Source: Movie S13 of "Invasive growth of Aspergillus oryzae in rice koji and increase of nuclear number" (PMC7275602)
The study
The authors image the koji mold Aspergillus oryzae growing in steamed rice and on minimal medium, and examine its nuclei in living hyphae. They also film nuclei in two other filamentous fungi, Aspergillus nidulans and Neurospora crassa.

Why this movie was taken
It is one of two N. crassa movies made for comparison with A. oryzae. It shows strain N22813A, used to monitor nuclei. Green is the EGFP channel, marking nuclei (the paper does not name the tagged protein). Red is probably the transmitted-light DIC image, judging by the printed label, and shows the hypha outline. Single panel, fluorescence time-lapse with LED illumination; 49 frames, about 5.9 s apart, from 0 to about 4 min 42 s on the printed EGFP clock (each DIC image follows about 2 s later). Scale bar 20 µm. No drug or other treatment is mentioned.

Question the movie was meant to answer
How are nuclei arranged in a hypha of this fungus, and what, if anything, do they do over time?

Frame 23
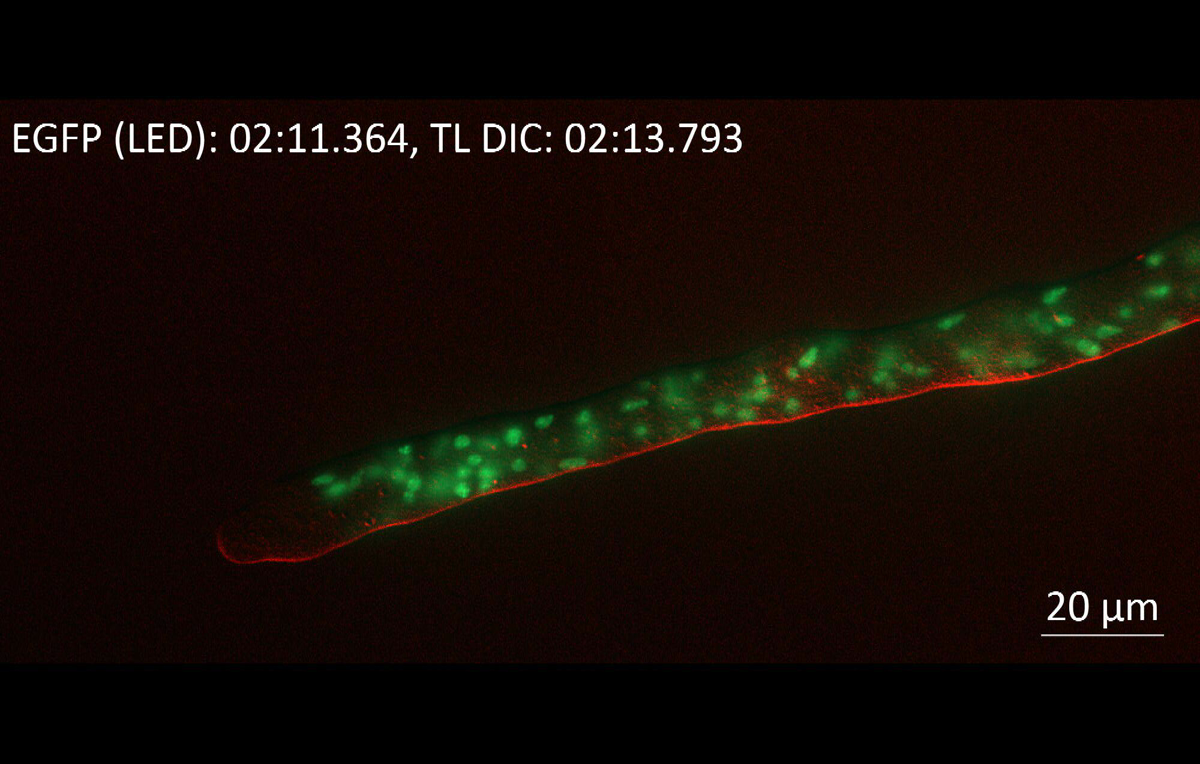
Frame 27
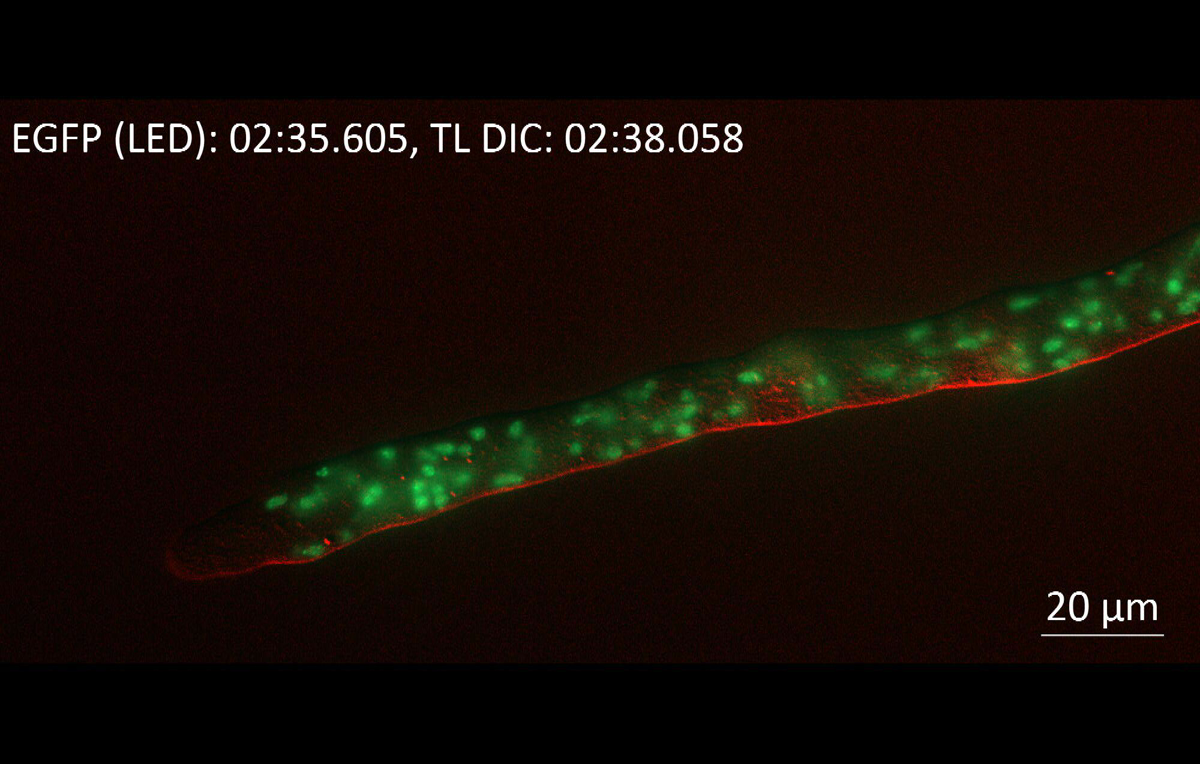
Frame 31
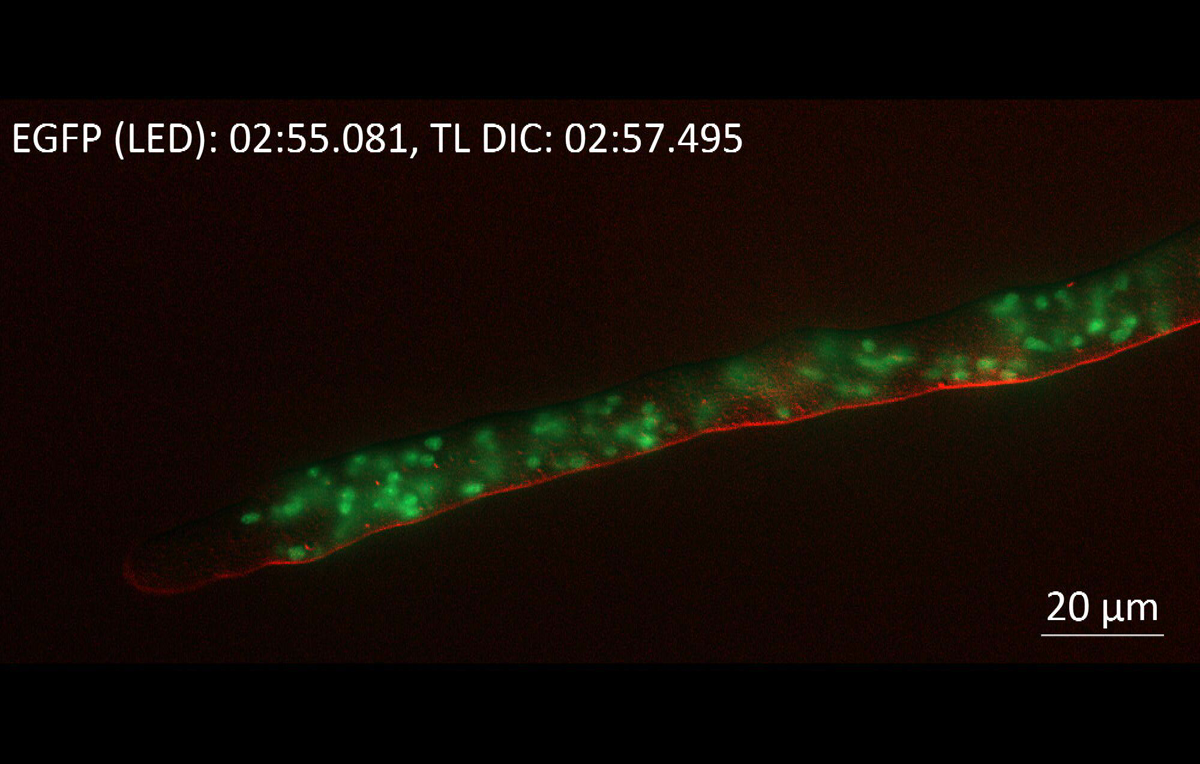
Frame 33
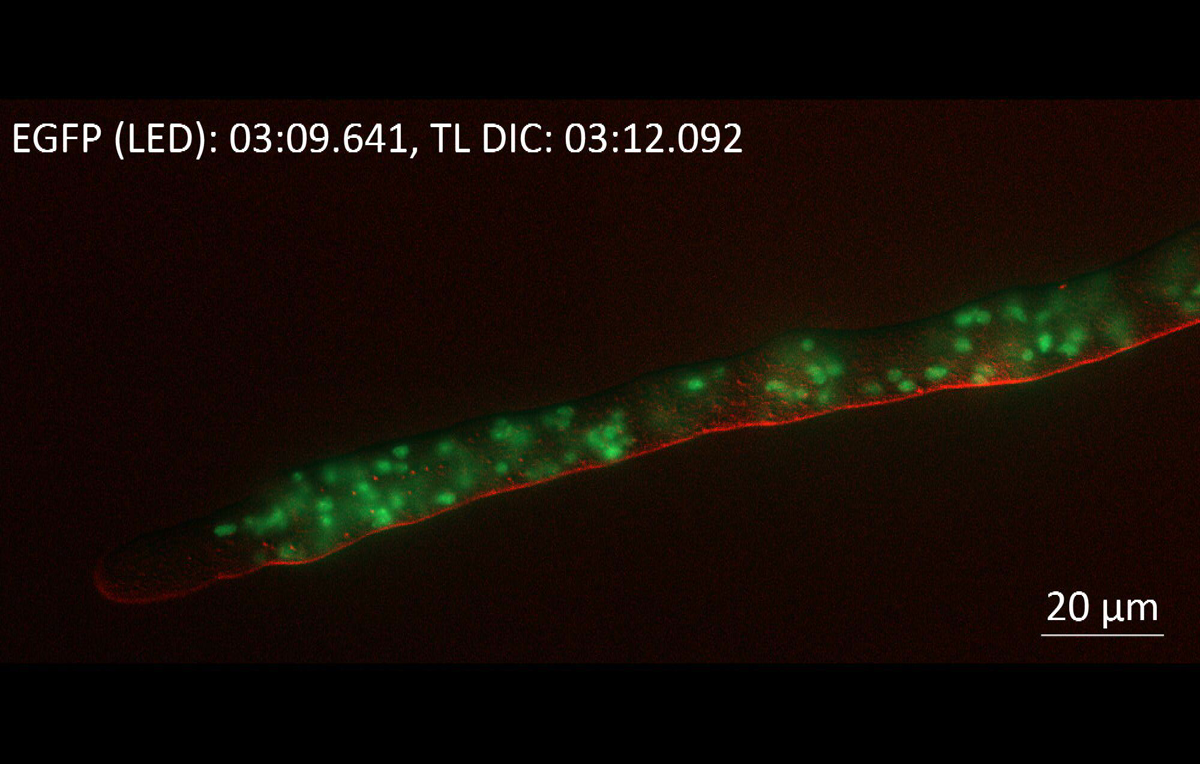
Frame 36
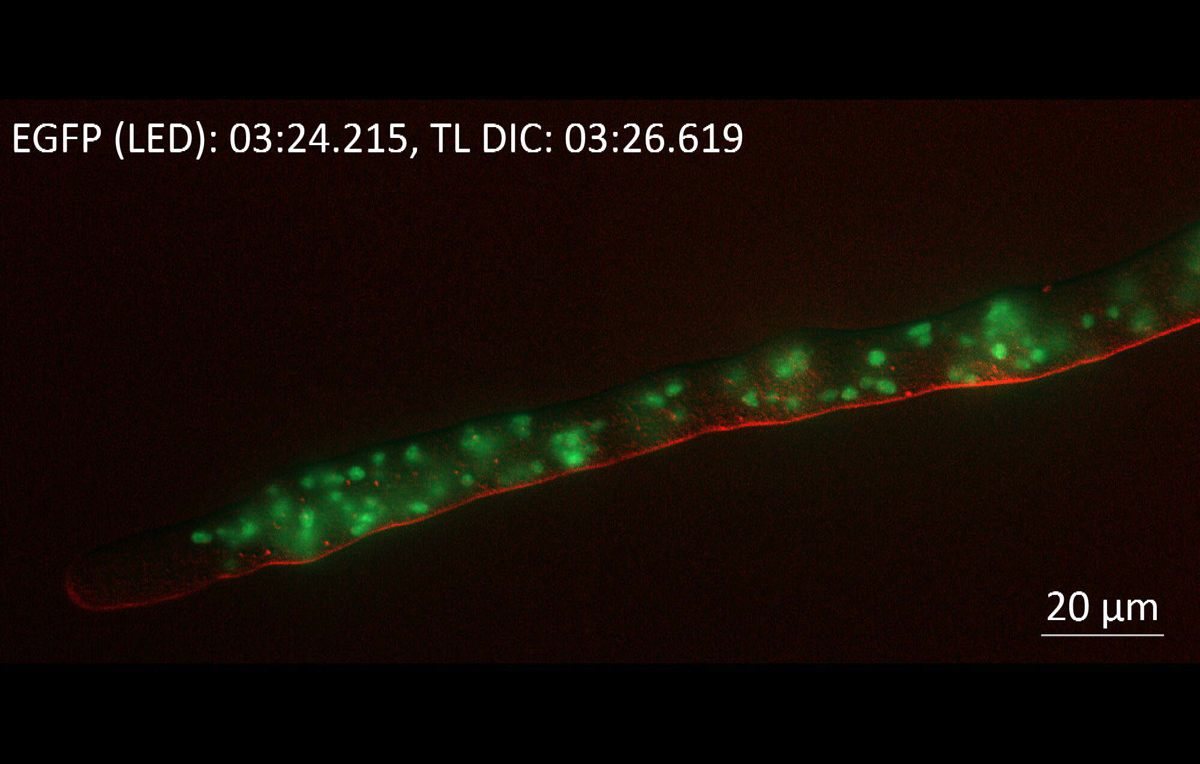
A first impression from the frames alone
Tapered nuclei slide rearward at nearly the same place twice, both times when forward flow is weak. Seen: around 1:42–2:06 and again around 4:08–4:18 a tapered or spindle-shaped nucleus moves about 3.5–6 µm away from the apex, with its thin tail leading. Neighbours, including one just beneath it in the second event, move tipward. Established: dynein can pull nuclei along microtubules, giving a pointed leading end. Inference: a retrograde pull may act all the time and win only when flow drops, or an eddy may sit in the bulge. The repeat in place and flow state suggests a fixed local cause.

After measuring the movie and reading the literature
Some nuclei creep backward when forward flow lulls
In one growing Neurospora hypha, two clearly followed stretched nuclei (and a third, less certain one) beside one wall slid 4–8 µm away from the tip while others moved forward, mostly while the forward stream was slow; the images cannot tell a motor pull from a small eddy.

What cannot be settled comes first. Nothing here labels microtubules or removes a motor, and the only available test of eddy against motor, movement of the transmitted-light texture, was inconclusive along the path of the nuclei. The other N. crassa movie is too coarse to repeat the measurement. All counts are from one hypha.

The sighting itself stands: 2 of 2 claimed reversals are real. In the first, a nucleus at the upper wall with a fine tail pointing rearward went back about 6 µm between frames 19 and 22 (3.7 µm of it free of overlap), then was swept tipward. In the second, one went back 4.4 µm between frames 43 and 46; two trackers found it. In both, a nucleus just below moved forward, and the wall did not shift in x.

Weak flow is a plausible shared factor. The ten slowest of 48 intervals form three lulls, and 3 of 3 hold an upper-wall stall or reversal, including a stall the first reader missed. Upper-lane steps were stalled or rearward in 15 of 58 cases during lulls and 11 of 231 outside (circular-shift p 0.042, near the floor for so few lulls). Against this, event 2 began before the lull, 4 of 21 stall runs lay wholly outside lulls, mid-depth nuclei were not slow late in the last lull, and the rearward lull steps come from only three tracks. Slower flow alone should let more nuclei cross zero; the excess over that expectation is not significant (p 0.08-0.10).

A fixed local cause is not supported. A third, less secure reversal of 7-8 µm occurred about 30 µm nearer the tip, the first stall was upstream, and stalls at the lower wall also rose in lulls.

A cytoskeletal pull or tether is my best guess (0.5), because a thin end leads and neighbours go the other way. An eddy or slow wall layer is close behind (0.35): a round neighbour may have reversed for one step, and tapered nuclei also drift forward.

The source paper reports none of this: Fig. 7d shows stills, and supplements 1, 10 and 11 concern other experiments. Retrograde nuclei in N. crassa are already stated in PMC3741187, and stretched nuclei moving against flow are documented in Phytophthora (PMC6775453). The most relevant paper, Ramos-García 2009, could not be opened. What remains new is only a suggested clustering in flow lulls in one cell.

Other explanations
1. Eddy or slow wall layer in the bulges (0.35). For: events 1-3 are at bulges; round partner; stalls at both walls in lulls; weak rearward DIC peaks beside forward ones (event 1 +18 px z 3.0 v -17 px z 3.2; event 2 +29 px z 3.0). Against: nearby DIC moves forward in event 0 (-10 px, z 8.1) and deeper in event 1 (-14 px, z 4.1); the wall lane in event 2 peaks near zero (-1 px, z 5.3, may include static wall). Control frames read forward at z 7-10 in fast flow, but only 2.5 in the wall lane of f22-25.
2. Identity swap or focal exchange (0.1; higher for event 3 and the round partner). Against: event 1's long tail is followed f20-f22; event 2 is smooth over three steps.
3. Slow flow merely lets normal scatter cross zero. The additive model predicts 3.2% rearward upper-lane steps in lulls, 12.1% observed, but that excess rests on 3 tracks, and the residual shift is not significant (median p 0.10, 90th percentile p 0.083).
4. Stage drift (<0.02): walls still in x, neighbours go the other way.

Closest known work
Nearest opened in the same species: PMC3741187, which states that anterograde and retrograde motility of microtubules and nuclei was observed previously in N. crassa, and shows plus-end comets going both ways. Same: retrograde nuclei. Differs: no shape or flow-lull analysis in the passages read.
Nearest in behaviour: PMC6775453 (opened), oomycete Phytophthora; most nuclei ride the flow, a minority stop, stretch and move against it (8.5%), centrosome at the leading end, fewer stretched or active nuclei with benomyl. Differs: organism; the authors contrast fungi.
PMC2794216 (Ramos-García 2009, bulk flow propels nuclei in N. crassa): tried, not open. From memory only, it reports a small active retrograde share and would cover the core finding.
PMC5133687 and PMC2694278 opened: cite bulk flow or streaming, nothing on reversals in passages read.
Left as new: only the suggestion that reversals cluster in flow lulls, n = 1 hypha.

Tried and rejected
DIC texture to separate eddy from motor: works in fast flow, inconclusive on the path. DIC granule below event 1 moved tipward only at f22-23, when the nucleus was also going forward. First tracker (9 of 1,416 steps rearward >0.15 µm/s) is forward-biased; the second allows stops but still misses event 1. My earlier idea that position at the upper wall matters was dropped: lower-wall stalls rise in lulls too. My earlier steady-pull version was lowered after the residual test. Tip tracking valid only to about f36; xcorr value -0.37 at interval 44 treated as a mis-lock. Movie S12 kymograph too coarse. Searches for other fungi and motor mutants found no closer open paper.

